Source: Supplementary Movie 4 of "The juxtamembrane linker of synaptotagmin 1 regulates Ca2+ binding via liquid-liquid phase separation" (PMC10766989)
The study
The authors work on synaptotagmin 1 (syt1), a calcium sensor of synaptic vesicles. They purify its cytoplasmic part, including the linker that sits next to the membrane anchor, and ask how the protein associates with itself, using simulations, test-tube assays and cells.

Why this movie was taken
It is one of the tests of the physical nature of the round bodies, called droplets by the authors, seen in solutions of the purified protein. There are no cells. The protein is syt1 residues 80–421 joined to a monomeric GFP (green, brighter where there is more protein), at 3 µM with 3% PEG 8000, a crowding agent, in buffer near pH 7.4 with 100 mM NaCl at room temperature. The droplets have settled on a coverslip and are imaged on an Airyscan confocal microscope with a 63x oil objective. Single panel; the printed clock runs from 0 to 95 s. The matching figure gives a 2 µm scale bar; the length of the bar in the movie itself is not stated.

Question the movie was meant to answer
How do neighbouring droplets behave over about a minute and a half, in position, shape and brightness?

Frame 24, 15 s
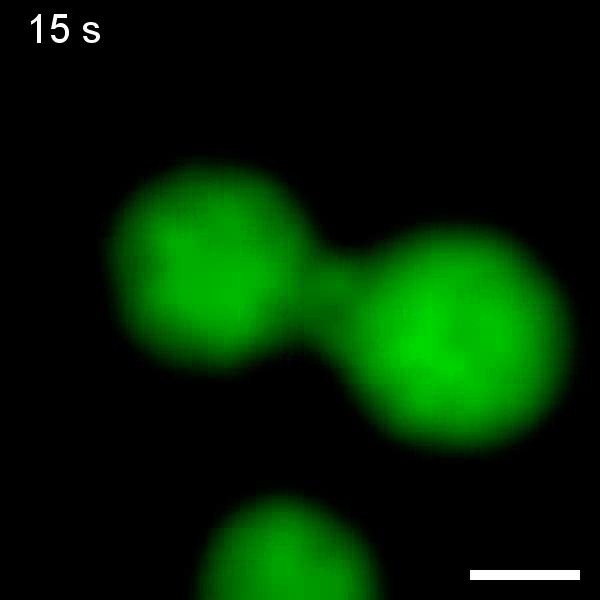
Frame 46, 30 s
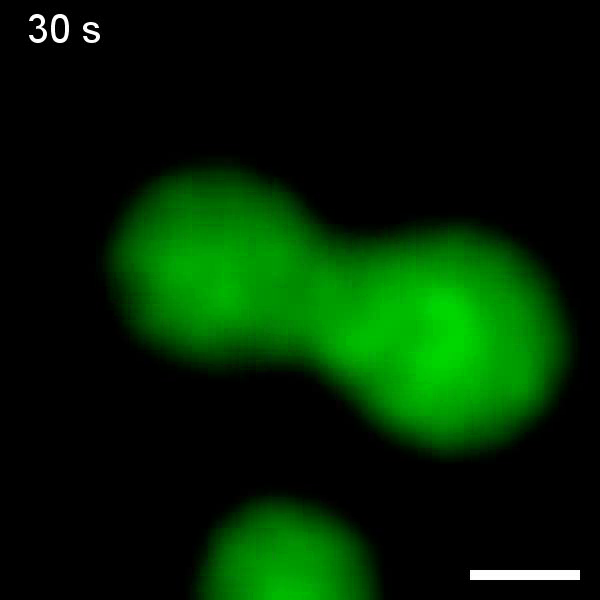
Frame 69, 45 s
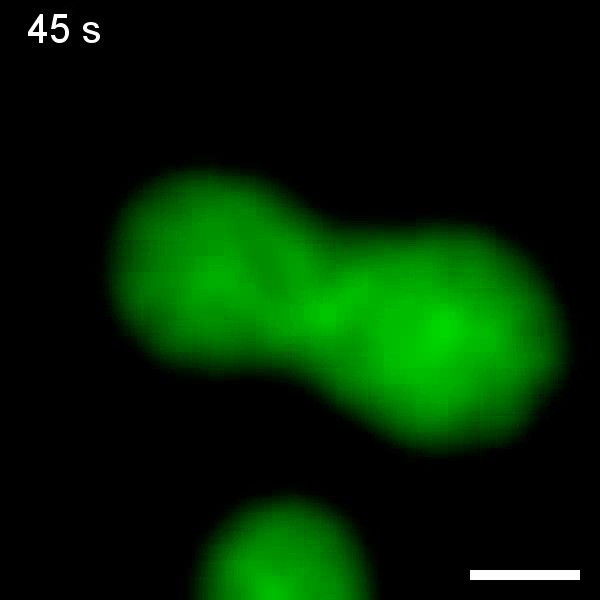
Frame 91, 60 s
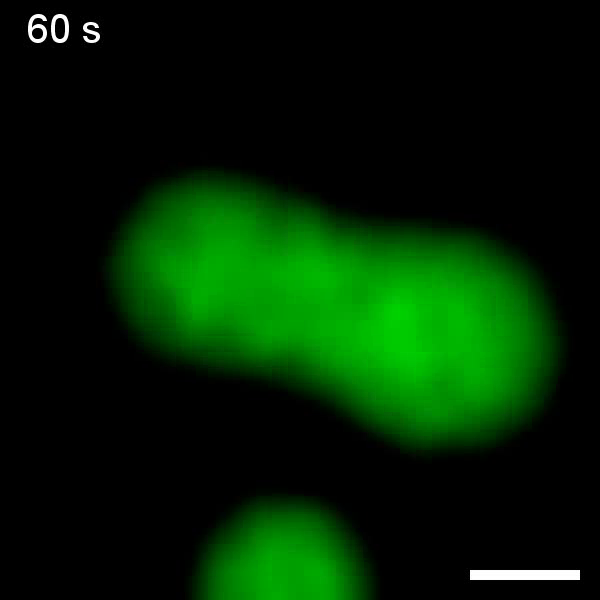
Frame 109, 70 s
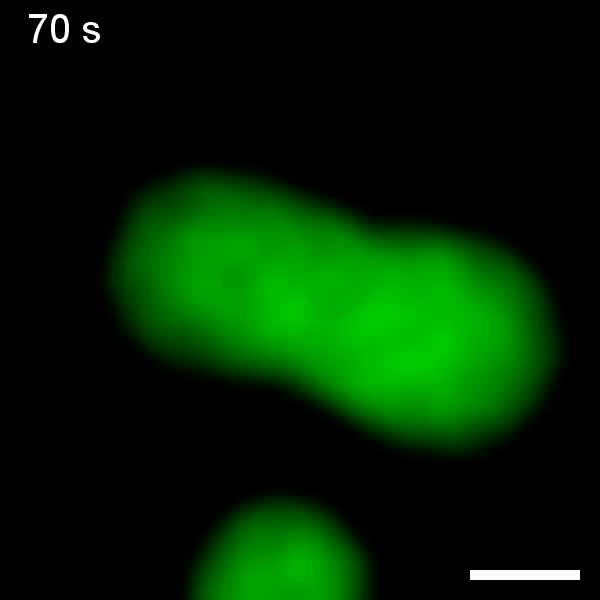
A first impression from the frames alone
The neck fills almost completely while the body hardly shortens, like non-densifying sintering. Seen: the neck grows from a faint bridge to about 1.7 bars, matching the smaller lobe. The body loses only 5-8% of its length, and its imaged section grows about 4% after 10 s. Established: free viscous drops fusing by bulk flow draw their ends inward as the neck opens. Necks that grow without centres approaching are typical of pinned or wetting drops, and of sintering by surface diffusion or by transport through the surrounding phase. Inference: adhesion to glass is the simplest cause. Less obviously, syt1 molecules could leave convex surfaces and re-deposit in the concave neck, along the surface or through the dilute phase, so that the reshaping is partly molecular exchange rather than flow. Neither the notes nor the background considers this route.

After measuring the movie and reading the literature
Droplets on glass merge but barely shorten
In the one fusion event filmed, two syt1 protein droplets resting on a coverslip fill the gap between them within 95 seconds while the pair shortens by only about 5-7%, roughly half of what freely floating liquid drops should do, most simply (but untested) because they stick to the glass.

This is one event in one movie, and the tests that would settle its cause (z-stacks, suspended droplets, passivated glass, two colours) cannot be run on these files.

Two syt1 droplets on a coverslip join, and the first reader noticed that the waist fills while the pair barely shortens. That is correct. The movie has 20 distinct images 5 s apart. The neck grows from nothing to 184 px, 98% of the smaller lobe's width, while the body shortens by 4.9-6.7%, depending on threshold. There is no measurable shortening in the first 20 s.

Is this abnormal? Free drops also shorten little at first. I compared the data with an idealised volume-conserving shape and then blurred and measured that shape with the same thresholds. It should shorten by about 10-14% at the final neck, so the observed value is about half. The shortfall is real but more modest than the title suggests, and the early part could be exaggerated by blur. 'Non-densifying' overstates it: the right end retracts and the centres approach by about 5%, late.

A second feature hints at the cause. At time zero the outlines are 0.7-1 um apart, yet are bridged in 5-10 s without the lobes approaching. Contact probably lay outside the imaged plane, as for caps touching at their feet (inference). Free spheres seen off their equator would also show a gap, but should shorten more. Methods mention settled droplets on coverslips and no passivation, and other condensates pin on such glass, distorting fusion measurements. I put adhesion at about 70%. Round outlines with no visible foot, and lobes that narrow, do not specifically favour it.

Deposition through the surrounding phase is unlikely. Two measurements lean its way: an exponent near 1/3 fits best, and the bleached droplet in Movie 5 regains most of its total signal. Both are ambiguous. Droplets form at 0.3 uM, so the surrounding phase is dilute; balanced exchange could take minutes, but net curvature-driven transport would take about 2,000 s to weeks, and surface diffusion longer still, under assumed values. Ordinary flow suffices: the FRAP half-time implies about 24 Pa s, needing a tension near 1.5 uN/m.

The source shows the event in Fig. 4a, still elongated at 70 s, and says the droplets 'fuse and relax into a larger droplet', without neck or length data. The lesson is a caution: merging is seen, free relaxation is not, so this timescale should not be used for viscosity or tension.

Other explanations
1. Net re-deposition through the dilute phase (the reader's less obvious route), about 3%. For: of the fixed exponents tried, 1/3, the evaporation-condensation value, fits best at all three thresholds. Movie 5's total droplet signal recovers from 0.89 to about 0.98 of pre-bleach, so exchange may occur, unless this is focus, dye recovery or display scaling. Against: droplets already form at 0.3 uM in 3% PEG (Fig. 3e), so the dilute phase is at or below about 0.3 uM. With assumed 1-5 mM dense phase, D 50 um2/s and tension 1-100 uN/m, balanced turnover takes 80-400 s but net curvature-driven transport about 2e3-5e6 s (190-4700 s even at 1 mN/m). FRAP fills from the spot edge inward and the droplet rim does not refill first.
2. Surface diffusion, about 2%. Against: 3e4 s or more at tensions up to 100 uN/m, for a generous 1 um2/s. Exponent 1/7 fits about 3, 5 and 9 times worse than 1/3 at thresholds 25, 50, 80.
3. Plane away from the equator of free spheres, about 8%. For: explains the starting gap. Against: at the plane matching the gap, shortening within the section should be larger, 17.5% at neck 0.9.
4. Viscoelastic or ageing droplets with partial arrest, about 15%, alone or with adhesion. For: slowing neck, elongated end shape at 95 s. Against: shape is still changing and FRAP recovers nearly fully, in a different droplet.
5. An unseen small droplet supplying the first bridge: not excluded for 0-10 s, when area rises about 7% (68,880 to 73,620 px). It does not explain the later 85 s.
6. Artefact: repeated frames, drift and threshold choice are excluded for the late shortfall. Blur could explain part of the early neck.

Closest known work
NEAREST: PMC10586374 (opened in part): condensates adhere to microscope slides, and droplet pinning causes underestimated surface tension from fusion of two sessile droplets on a slide; Laf1-AK-Laf1 has a 30-degree contact angle on bare glass. Same: the proposed cause and its effect on fusion assays. Differs: other proteins, no neck-versus-length curve in the passages read. Left as new: only the numbers for one syt1 event.
PMC10673007 (opened in part): review of bridge growth between drops on surfaces; wetting drops touch at the contact line and pinning alters dynamics. Same physics, simple liquids.
PMC11145189 (opened in part): condensate adhesion to glass, contact angles by passivation, a fusion assay.
PMC8514506 (opened in part): shear relaxation governs condensate fusion; relevant to rival 4.
PMC11788481 (opening of abstract only): simulated arrest of condensate coalescence.
PMC11424094 (opening of abstract only): condensate exchange timescales.
PMC10441399 (opened in part): preprint of the source.
In 7 searches I found no paper proposing neck filling by deposition through the dilute phase in protein condensates.

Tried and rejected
Neck exponent: local slopes run from about 0.3 to 0.7 with start time and threshold, and although 1/3 fits best of the fixed values, with so few points and a free start time it does not identify a mechanism. Off-equator section: predicts more shortening, not less. Synthetic positive control: the measurement does detect free-drop shortening, but weakens the early (20 s) shortfall under strong blur; it uses equal drops, real diameters differ by about 11%. Movie 5 as an exchange test: total signal recovers, which goes against pure internal mixing, but brightness and focus changes make it ambiguous; no rim-first recovery. Dimming of the small neighbour in Movie 5 was considered as ripening, but the large droplet's section also shrinks about 10%, so focus change is as likely. The third droplet in Movie 4 does not shrink. Edge profiles were not decisive for droplet height.

